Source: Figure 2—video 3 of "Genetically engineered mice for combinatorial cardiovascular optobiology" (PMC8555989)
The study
The authors made 21 mouse lines that express light-activated effectors or fluorescent calcium sensors in chosen cell types, mainly cardiovascular, and tested where each is expressed and whether it works.

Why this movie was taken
It tests the sensor line Hcn4BAC-GCaMP8, in which the Hcn4 locus on a BAC directs the green calcium sensor GCaMP8 (brighter when calcium rises) to the cardiac conduction system. The movie shows the atrioventricular junction of an adult heart beating spontaneously. The matching still figure describes the junction between right atrium and right ventricle, with the outer wall over it removed to expose the internal tissue; the movie is probably the same preparation. Single panel. The colours are false colours for the intensity of one fluorescence channel, added in ImageJ (a 16-colour table in the matching figure: black and blue low, red to white high); they are not separate markers. Tissue movement can also change the local brightness. The printed clock runs from 0 to about 2.31, probably in seconds (no unit shown). No scale bar.

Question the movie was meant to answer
Does GCaMP8 fluorescence in the exposed junction change during spontaneous beating, and if so where, and when relative to any tissue movement?

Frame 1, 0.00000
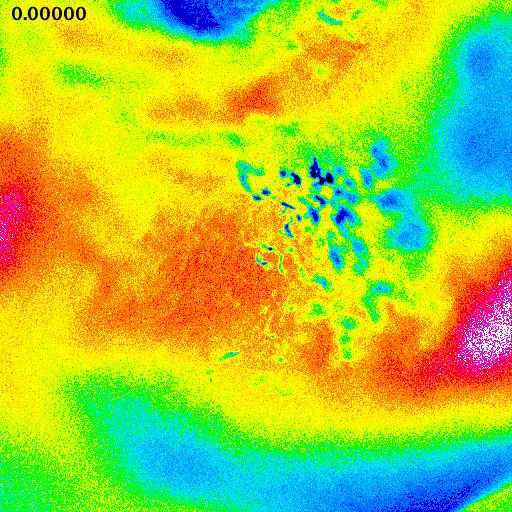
The atrioventricular junction is the heart's normal electrical bridge from atria to ventricles: the AV node delays each impulse so the ventricles can fill, then passes it to the His bundle. Hcn4, a channel carrying the pacemaker "funny" current, is enriched in these conduction myocytes, so its BAC directs GCaMP8 to them. In such cells, as known from other work, each action potential opens calcium channels and triggers release from the sarcoplasmic reticulum; calcium is then pumped back or extruded before the next beat. GCaMP8 should therefore brighten and fade once per beat, slightly slower than calcium itself. In working muscle the same rise drives contraction, so the test is whether fluorescence rises in place, and before the tissue moves.

At clock zero the exposed junction already glows at a moderate level over a broad central area, with stronger signal at two opposite edges. One frame cannot separate resting sensor fluorescence, autofluorescence and a calcium transient under way, so the beat phase is unknown. The sharp, dim patches clustered beside the central area are probably non-expressing tissue or surface gaps rather than low-calcium cells; they will serve as landmarks for contraction. No individual myocytes or node boundary can be identified.

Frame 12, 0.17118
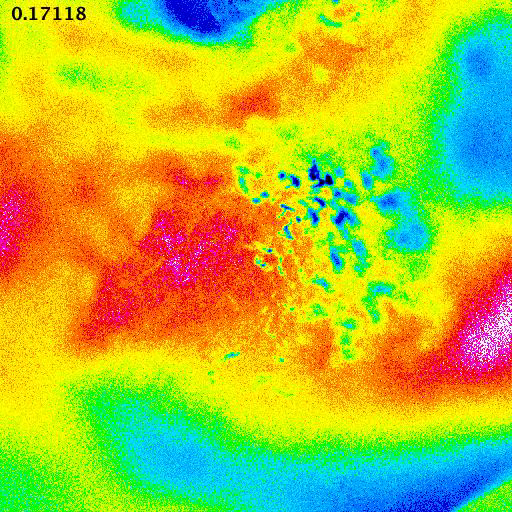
The Hcn4-expressing tissue of the junction has fired, and its calcium is now high. GCaMP8 stayed level or dimmed slightly until about clock 0.086, then brightened sharply by 0.171, across the central area and on toward the nearer bright edge. The moderate glow at clock zero was therefore close to the between-beat level, not a transient near its peak. A rise this fast over so broad a region fits an action potential spreading through coupled myocytes and opening L-type channels, with calcium-triggered store release probably adding to it; ryanodine, which blocks that release, stops firing in isolated mouse AV-nodal cells (PMC4673654).

Neighbouring tissue moves first. By 0.086, with the central area still dim, the edge of a separate structure beyond the dark gap has swung inward and the landmark patches are displaced. By 0.171 that edge is already swinging back. Muscle elsewhere, perhaps atrial, probably began contracting before this tissue's sensor responded, although the landmarks were not at rest at clock zero and the sensor lags calcium.

The landmarks shift only slightly more by 0.171 and the bright opposite edge barely changes, so movement explains little of the rise. The active area is uneven, probably reflecting differences in expression, depth or activation time, and appears within one sample, so no conduction direction can be read.

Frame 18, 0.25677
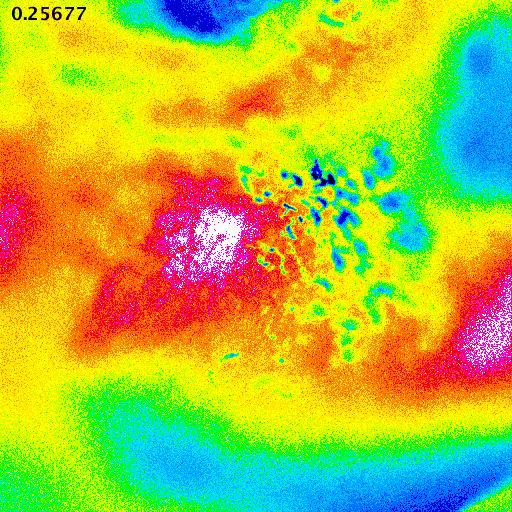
The Hcn4-expressing tissue is still raising its calcium signal, now mainly in the part of the central area beside the dim landmark patches. That focus has become the brightest part of the junction, while tissue toward the nearer bright edge has levelled off or dimmed slightly. The previous time point therefore caught the transient still climbing, not at its peak.

The landmarks have shifted together by only a small distance, away from the focus, whereas the brightest spot has moved much farther toward them. Carried tissue therefore cannot account for the gain, though a change in focus could add to it.

The uneven timing would fit later activation of slowly conducting nodal myocytes, whose sparse gap junctions and calcium-dependent upstroke delay the impulse in other preparations. Slower calcium removal, the sensor's lag or denser expression could also explain it, and this focus cannot be called the compact node from fluorescence alone. The small shift probably reflects contraction, locally or in neighbouring muscle.

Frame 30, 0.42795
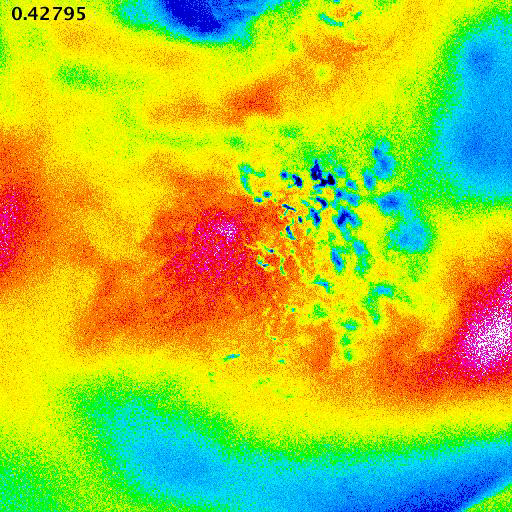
The Hcn4-expressing tissue is clearing its calcium: the transient was highest, among the sampled times, near clock 0.257. GCaMP8 then dims steadily across the central area and toward the nearer bright edge. The brightest signal shrinks around the same focus instead of travelling onward, so these frames show recovery in place, with no sign of a calcium wave moving out of it.

In cardiac myocytes, SERCA returns most calcium to the sarcoplasmic reticulum and the sodium–calcium exchanger expels much of the rest, resetting the cells for the next beat. That probably happens here, although slow calcium release from the sensor may stretch the decline.

The dim landmarks hardly move and the opposite bright edge stays nearly constant, so neither movement nor bleaching of the whole field explains the loss. The focus remains the brightest part of the central area as it fades. Later activation, slower removal and denser expression all remain possible.

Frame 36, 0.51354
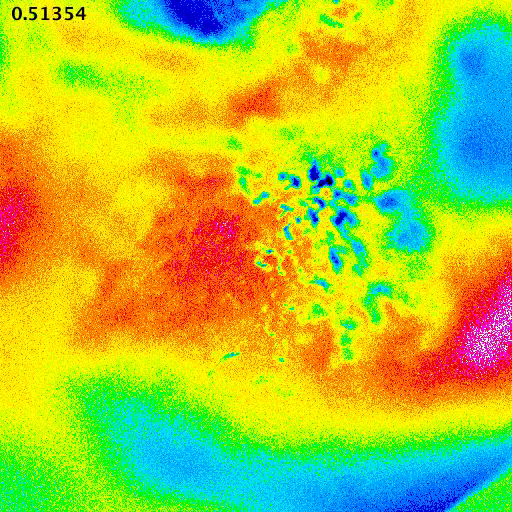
The Hcn4-expressing tissue at the focus keeps clearing its calcium, somewhat more slowly than before, and the brightest spots there thin out while the rest of the focus also dims. A slowing decline is expected as calcium falls and the pumps have less to remove; slow unbinding from the sensor would look similar.

The junction itself now moves more noticeably. The dim landmarks shift together toward the focus, opposite to their earlier displacement, and several small ones blur or change outline, so the surface has probably also tilted or left the focal plane. The separate tissue edge beyond the dark gap swings inward again at the same time, by much more than the landmarks. A movement this wide fits a new pull from neighbouring muscle better than passive relaxation here.

Tissue between the focus and the strip of brighter signal above the landmarks turns upward at the same sample: the upper margin of the central area and the band above it gain GCaMP8 while the focus is still losing it. An early calcium rise in those cells is possible, but they move in this sample, so tilt or refocusing could also brighten them.

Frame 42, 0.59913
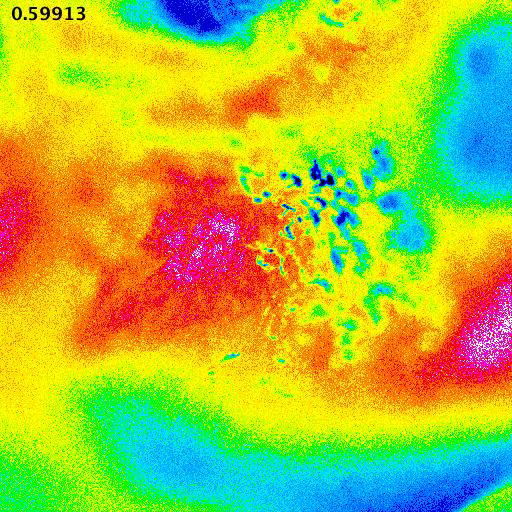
The Hcn4-expressing tissue has fired again. Within one sample GCaMP8 rises across the central area and toward the nearer bright edge, in the same territory as before and strongest at the same focus. This repeat shows a beat-by-beat calcium transient, with each new action potential reopening L-type channels and probably triggering store release again. The sampled rises are about 0.43 apart, give or take a sample: roughly 140 beats per minute if the clock is in seconds. This rise is caught at a later stage than the first one was at 0.171, because the landmark side of the focus is already the brightest, so the true interval is probably shorter than 0.43. The rate is far below a living mouse's 500–600, and also below the 267 ± 67 reported for isolated, perfused mouse hearts (PMC10663365), as might be expected of an opened and perhaps cool preparation.

The landmarks sharpen and move back, away from the focus, while the opposite bright edge barely changes, so movement cannot explain a gain this broad. Their shift toward the focus came one sample before the focus rose. Atrial contraction pulling on the junction could cause that, but its source is not marked. The upper margin, which had turned upward with that shift, keeps rising as the landmarks return, so real calcium probably contributes there.

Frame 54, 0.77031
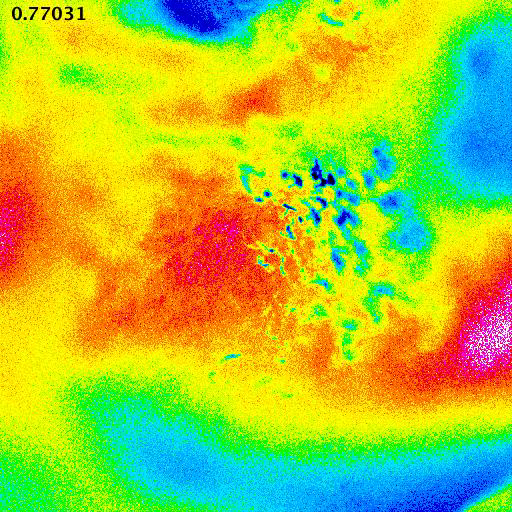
The Hcn4-expressing tissue is clearing the calcium of its second beat, but not everywhere at once. By clock 0.685 GCaMP8 already falls at the upper margin and on the side of the focus away from the landmarks, while the landmark side of the focus holds its level; by 0.770 the whole central area fades clearly, as does tissue toward the nearer bright edge. The brightest signal therefore shrinks toward the landmark side because that side peaks or recovers later, not because a wave moves on. Recovery is probably by SERCA and sodium–calcium exchange.

The landmarks barely move and the opposite bright edge stays nearly steady, so the fall is mostly a real loss of sensor signal.

The first beat also kept gaining at this landmark side while other tissue had levelled off. Both beats thus show the same lag, caught at different stages. Later activation through slowly conducting nodal cells would produce it, as would slower calcium release or removal there. Neither sample of this beat reaches the first beat's highest level at the focus, although a peak between samples could have been missed.

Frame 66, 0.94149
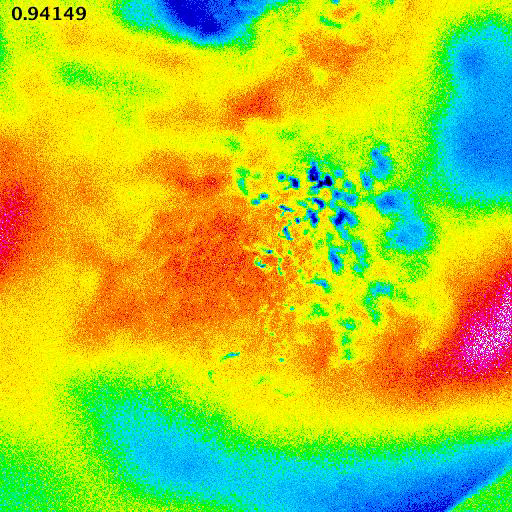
The Hcn4-expressing tissue has nearly finished clearing its second calcium load: GCaMP8 at the focus fades clearly by clock 0.856, then only slightly by 0.941. This is the same slowing tail as after the first beat. Yet the focus still sits above its level just before the first beat, although slow fading elsewhere in the field would pull it the other way. The first beat, which was also the brightest so far, therefore probably followed a longer rest.

The junction also repeats its late movement. The landmarks stay almost still until 0.856, then shift together toward the focus, some losing sharpness, as they did at 0.514. These shifts are about 0.43 apart, matching the beat interval. So abrupt a start, late in the decline, fits a new pull better than slow relaxation; atrial contraction is a plausible source, although the atrium's own firing is not resolved here.

Tissue between the focus and the strip above the landmarks brightens again in the same sample, including a distinct patch at the upper margin of the central area, while the focus is still dimming. Cells there could be firing before the focus, but tilt or refocusing locked to each beat would look similar.

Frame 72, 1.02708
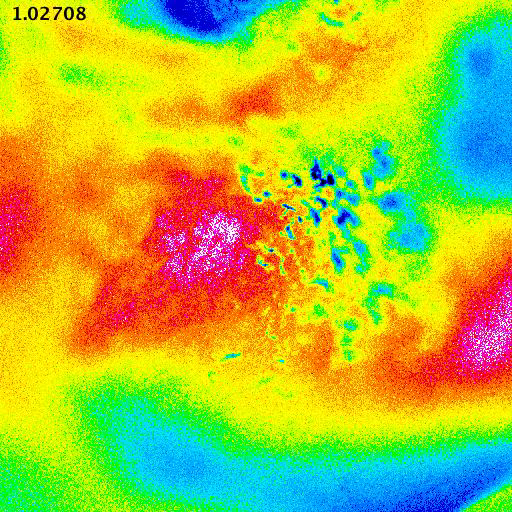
The Hcn4-expressing tissue fires a third time. GCaMP8 again rises within one sample across the central area and toward the nearer bright edge, strongest at the same focus. The second and third beats are caught at nearly the same stage of their rise, so the interval between them is close to 0.43. The first beat was caught earlier in its rise, so the first interval was shorter, probably nearer 0.38. The rhythm is thus only roughly regular, at about 140–150 beats per minute if the clock is in seconds. The third peak at the focus is higher than the second but lower than the first. Release that is smaller after a short interval and larger after a long one would fit, although this sampling can miss peaks.

The order also repeats: the landmarks move toward the focus one sample before the focus rises, then return as calcium climbs. The focus's own sampled rise therefore cannot drive that first pull. An atrial contraction preceding AV nodal firing would fit, with the return as relaxation or a pull from elsewhere, but atrial firing is not resolved.

The patch at the upper margin of the central area now brightens further and joins the active region, so it probably contains responding cells. That makes an early calcium rise there more plausible, but movement could still explain its faint start. The strip above the landmarks changes little.

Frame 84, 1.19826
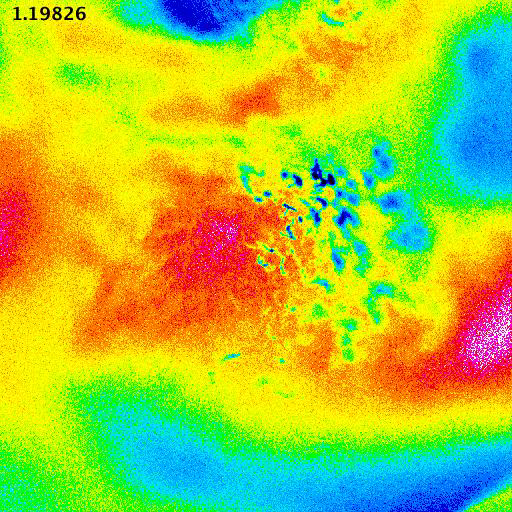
The Hcn4-expressing tissue is clearing the calcium of its third beat. By clock 1.113 GCaMP8 already fades at the upper margin and on the side of the focus away from the landmarks, while the landmark side almost holds its level; by 1.198 it falls clearly across the central area and toward the nearer bright edge. The second beat declined in the same order, so release and removal are repeating closely, again without a wave leaving the focus.

The patch at the upper margin fades while the neighbouring landmarks stay almost still and the opposite bright edge holds steady. Its fading is therefore probably real calcium recovery in responding cells, though that does not settle whether its faint start preceded the rest.

The landmark side of the focus has now peaked or recovered last on three beats. That repeat argues for a fixed local lag, from later activation or slower calcium handling, and against a peculiarity of the first transient alone.

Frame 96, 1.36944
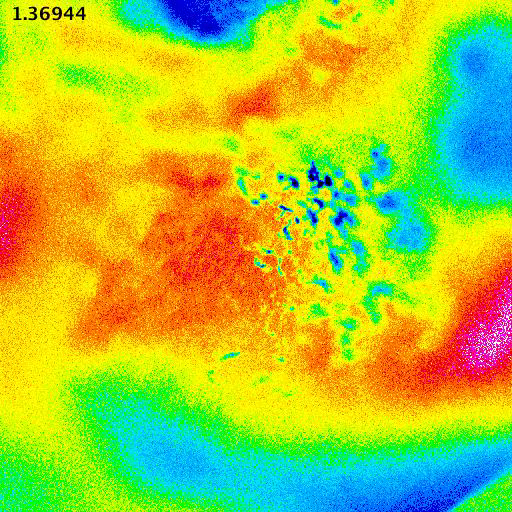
The Hcn4-expressing tissue finishes clearing its third calcium load, while cells at the upper margin of the central area probably begin the next beat. By clock 1.284 GCaMP8 fades at the focus and toward the nearer bright edge as the landmarks barely move. By 1.369 the focus loses its last brightest spots, but the upper-margin patch brightens distinctly, with a fainter gain beside it toward the nearer bright edge.

The landmarks shift together toward the focus at the same time, about 0.43 after their previous shift, so this pull is locked to the beat. The shift is much smaller than the patch and most landmarks stay fairly sharp, so carried tissue is a poor explanation. Firing of these cells before the focus gains support, although beat-locked tilt could still contribute. Calcium and movement appear within the same sample here, so this beat does not show which came first; before the first beat, neighbouring tissue moved while the central area was still dim.

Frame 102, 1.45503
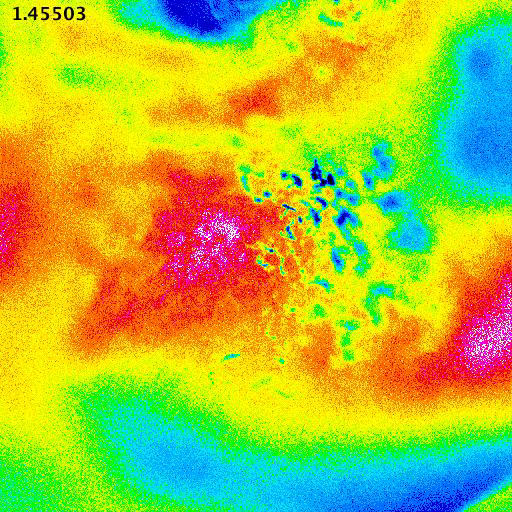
The Hcn4-expressing tissue fires a fourth time, and the order of the third beat repeats. The upper-margin patch had brightened one sample earlier; now GCaMP8 rises steeply at the focus, across the central area and toward the nearer bright edge, and the patch merges with the active region.

The landmarks move back, away from the focus, yet the patch brightens further. Reversed movement should have undone a purely positional gain, so real calcium there is more likely, though its faint start could still owe something to tilt. An impulse reaching these cells before the focus would fit, with slow nodal conduction a possible reason for the lag, but one sample of difference gives no path or speed. Which side of the junction the patch lies on is unknown, because the preparation's orientation is not marked.

The third interval, like the second, is a little over 0.42 or close to it, because these beats are caught at nearly the same stage. With the shorter first interval, the mean is about 0.41, so pacemaking is fairly steady near 145 beats per minute if the clock is in seconds.

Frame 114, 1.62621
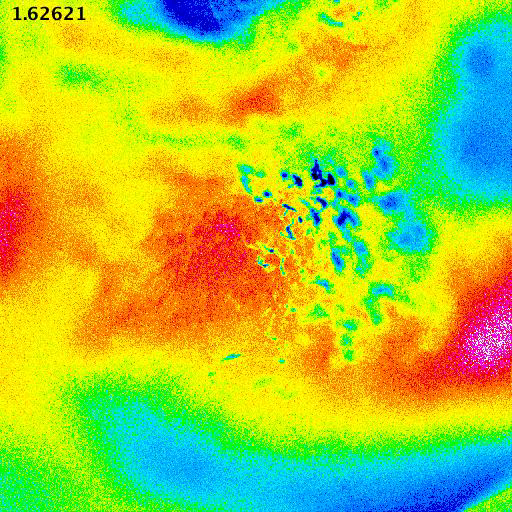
The Hcn4-expressing tissue is clearing the calcium of its fourth beat, in the same two steps as the second and third. GCaMP8 dims modestly by clock 1.541 as the brightest signal draws in toward the landmark side of the focus, then falls clearly by 1.626 across the central area and toward the nearer bright edge. The landmarks barely move and the opposite bright edge stays steady, so most of this is real calcium removal.

The upper-margin patch, which brightened before the focus, now nears the level of its surroundings while the focus stays high. Earlier firing would lead to earlier recovery, but a smaller transient or lower resting signal would look the same.

Fading also reaches some dim landmarks and the tissue above them. These weaker changes probably include scattered light from the active region, so the signal's outer limit is not a sharp boundary of Hcn4-expressing cells.

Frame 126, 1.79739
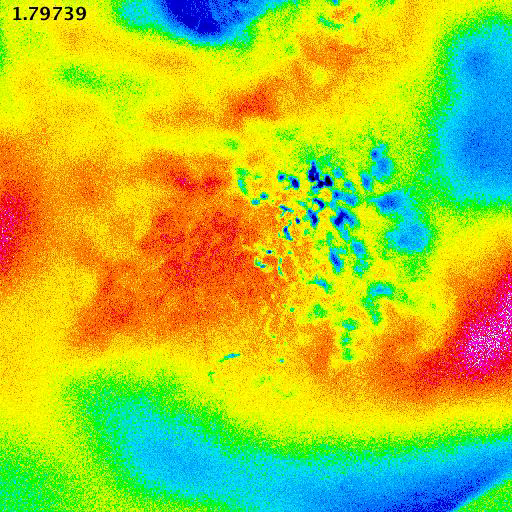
The Hcn4-expressing tissue finishes clearing its fourth calcium load by clock 1.712, when GCaMP8 at both the focus and the upper-margin patch is low, and by 1.797 it is starting a fifth beat. The patch now rises strongly, the tissue toward the nearer bright edge follows, and the side of the focus away from the landmarks gains slightly, while its formerly brightest spot gains little or nothing.

At matching samples 0.43 apart, this early signal was faint before the second beat, then stronger and wider each time. Each beat is therefore probably sampled slightly later in its rise, so the interval is a little under 0.43, though beat-to-beat variation remains possible. Read together, the series suggests that the patch fires first and the landmark side of the focus last, as slow nodal conduction could produce.

The landmarks again shift slightly toward the focus, too little to explain so broad a gain. Movement and calcium share one sample on this beat, so it does not show which leads.

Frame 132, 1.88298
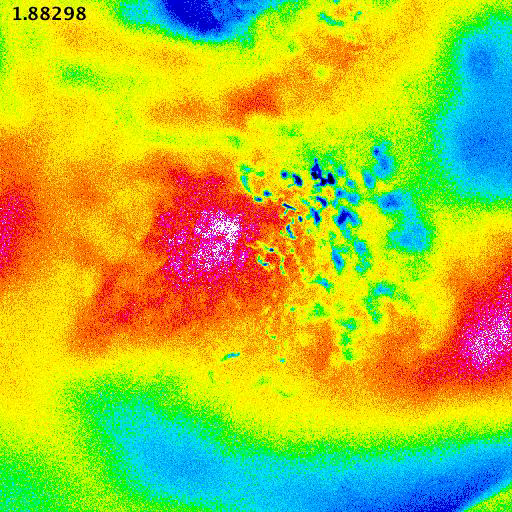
The Hcn4-expressing tissue completes the activation that its upper-margin cells began one sample earlier. GCaMP8 now rises most steeply at the landmark side of the focus, the part that had lagged, and this becomes the brightest tissue in the central area. The patch gains less, as expected for cells already well into their transient. This bears out the order suggested last time, patch first and landmark side last, and fits an impulse slowed in nodal myocytes; a slower calcium rise in simultaneously excited cells could look similar.

The first beat's late gain at this same spot now has a counterpart, so a fixed order sampled at different phases explains it better than an unusually slow first transient.

The landmarks again shift slightly away from the focus, far too little to carry in so broad a gain, and the opposite bright edge barely changes. Tissue between the nearest landmarks brightens too, either from responding cells or from light scattered out of the focus.

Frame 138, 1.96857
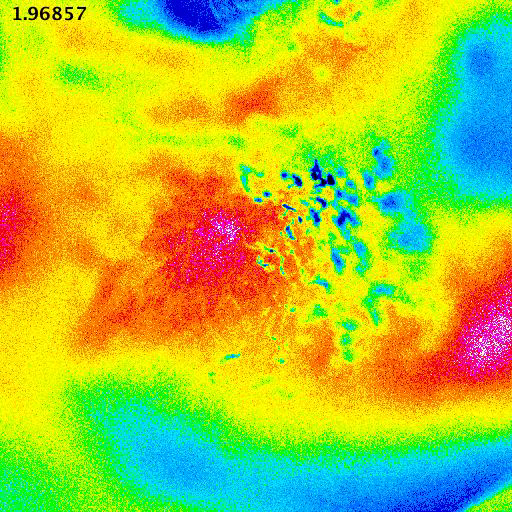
The Hcn4-expressing tissue is already clearing the calcium of its fifth beat. GCaMP8 falls across the central area, the upper-margin patch and the tissue toward the nearer bright edge, and the strongest signal shrinks back to the landmark side of the focus. The landmarks scarcely move and the opposite bright edge holds nearly steady, so this is mostly calcium leaving the cytosol, probably through SERCA and sodium–calcium exchange.

The loss is clear within one sample, whereas the second to fourth beats dimmed only slightly or modestly at matching times. That fits each beat being caught a little later in its cycle, supporting an interval just under 0.43; faster removal on this beat would look similar.

The landmark side, which rose last, also stays bright longest. Late activation would explain both, but denser expression or a larger transient could also keep it brightest as everything fades together.

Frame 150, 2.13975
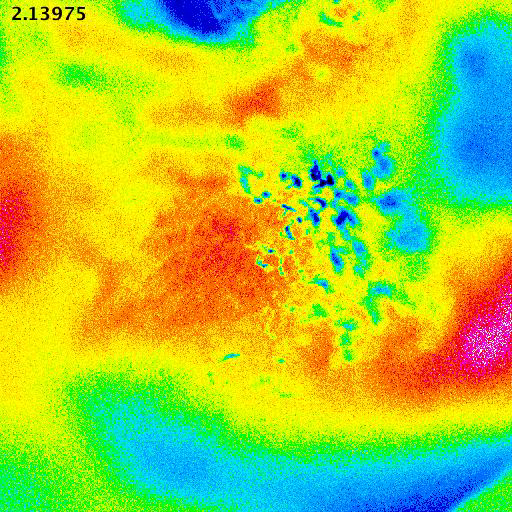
The Hcn4-expressing tissue has removed most of its fifth calcium load, and the mechanical start of the next beat has already begun around it. GCaMP8 falls clearly by clock 2.054, with the focus losing nearly all of its brightest spots, then further by 2.140 in the focus and toward the nearer bright edge. Pumps and exchanger are working on a dwindling load, drawn out by the sensor.

The landmarks hold still until 2.054, then by 2.140 make a small shift together toward the focus, and the separate tissue edge beyond the dark gap swings well inward. The focus is still dimming and the upper-margin patch shows no clear rise, though it has stopped falling and the band and strip above it gain faintly. This catches the pull before any clear calcium rise in the central area, as at 0.086. Muscle elsewhere, plausibly atrial, therefore probably starts it; sensor lag could hide a very early rise, and the faint gains above could be movement or the first responding cells.

The landmark side of the focus is still the brightest part of the central area, though only modestly. A contrast persisting this late is unlikely to come from activation timing alone. Denser expression, more tissue in focus or slower removal probably adds to it.

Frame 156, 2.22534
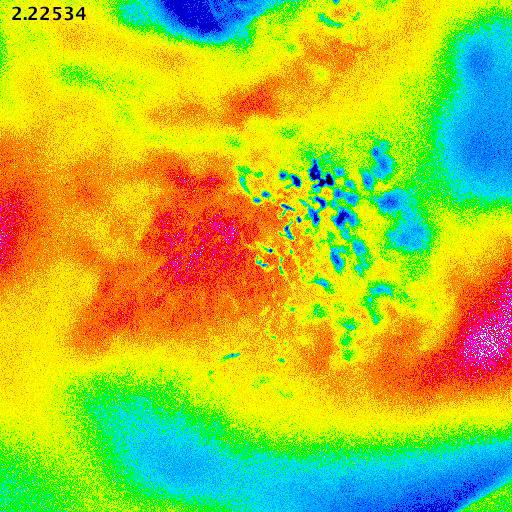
The Hcn4-expressing tissue fires a sixth time, one sample after the pull began at 2.140, so the rhythm holds. GCaMP8 rises strongly in the upper-margin patch, on the side of the focus away from the landmarks, and toward the nearer bright edge. The landmark side now gains too, though less.

At the matching moment of the fifth beat, that landmark side had gained little or nothing. This beat has therefore probably been caught further into its rise, which supports an interval slightly under 0.43. The uneven gain again fits activation that reaches the landmark side last, as slow nodal conduction could produce, though slower calcium release there would look similar.

The landmarks add little to the shift they had already made by 2.140 and stay sharp, the tissue edge beyond the dark gap is already swinging back, and the opposite bright edge barely changes, so movement cannot explain so broad a gain. On this beat the pull clearly came before the main GCaMP8 rise of the central area. Its source is not shown; atrial muscle contracting ahead of the AV node would fit.

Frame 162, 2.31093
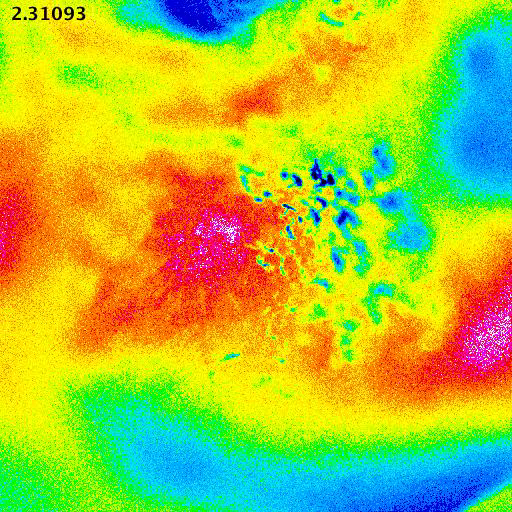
The Hcn4-expressing tissue continues its sixth activation unevenly. GCaMP8 climbs to its highest level of this beat at the landmark side of the focus while the upper-margin patch roughly levels off and tissue toward the nearer bright edge levels off or dims slightly. Expression density can scale a signal but would not make one region rise as another falls, so the regions differ in calcium timing. Late activation through slowly conducting nodal cells fits, as does slower calcium release there.

The first beat showed this same split at 0.257. Matching the two gives five intervals averaging about 0.41, or roughly 145 beats per minute if the clock is in seconds; the first was probably the shortest. At this matching stage the focus is clearly dimmer than on the first beat, although it started from a higher level. The first transient was therefore larger, as release after a longer rest would be.

The landmarks return slightly, away from the focus, too little to explain the gain. The junction therefore shows calcium transients largely in place on every beat, each accompanied by a small movement, and the recording ends before this beat recovers.

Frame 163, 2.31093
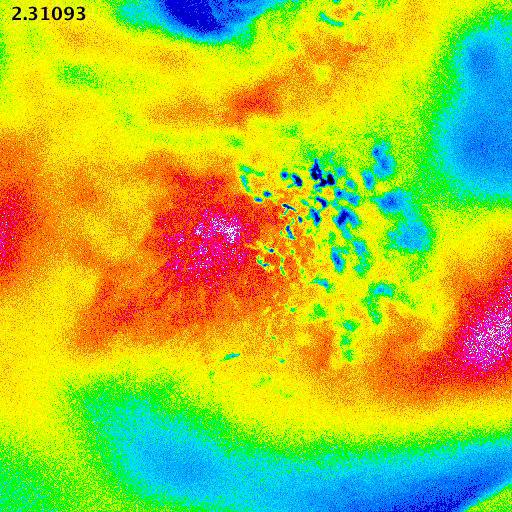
The Hcn4-expressing tissue has not moved on from its sixth calcium transient: the clock is the same, and the GCaMP8 pattern and dim landmarks match the previous frame, so this is the same moment repeated. It adds no evidence of a sustained calcium plateau or a pause in the rhythm.

The landmark side of the focus is high, but no later sample shows it falling, so its cells could still be gaining calcium. The first beat had reached its highest sampled level at the matching phase, so this one is probably near its peak too. Removal by SERCA and sodium–calcium exchange would be expected next, as after the five earlier beats, but it is not recorded here.

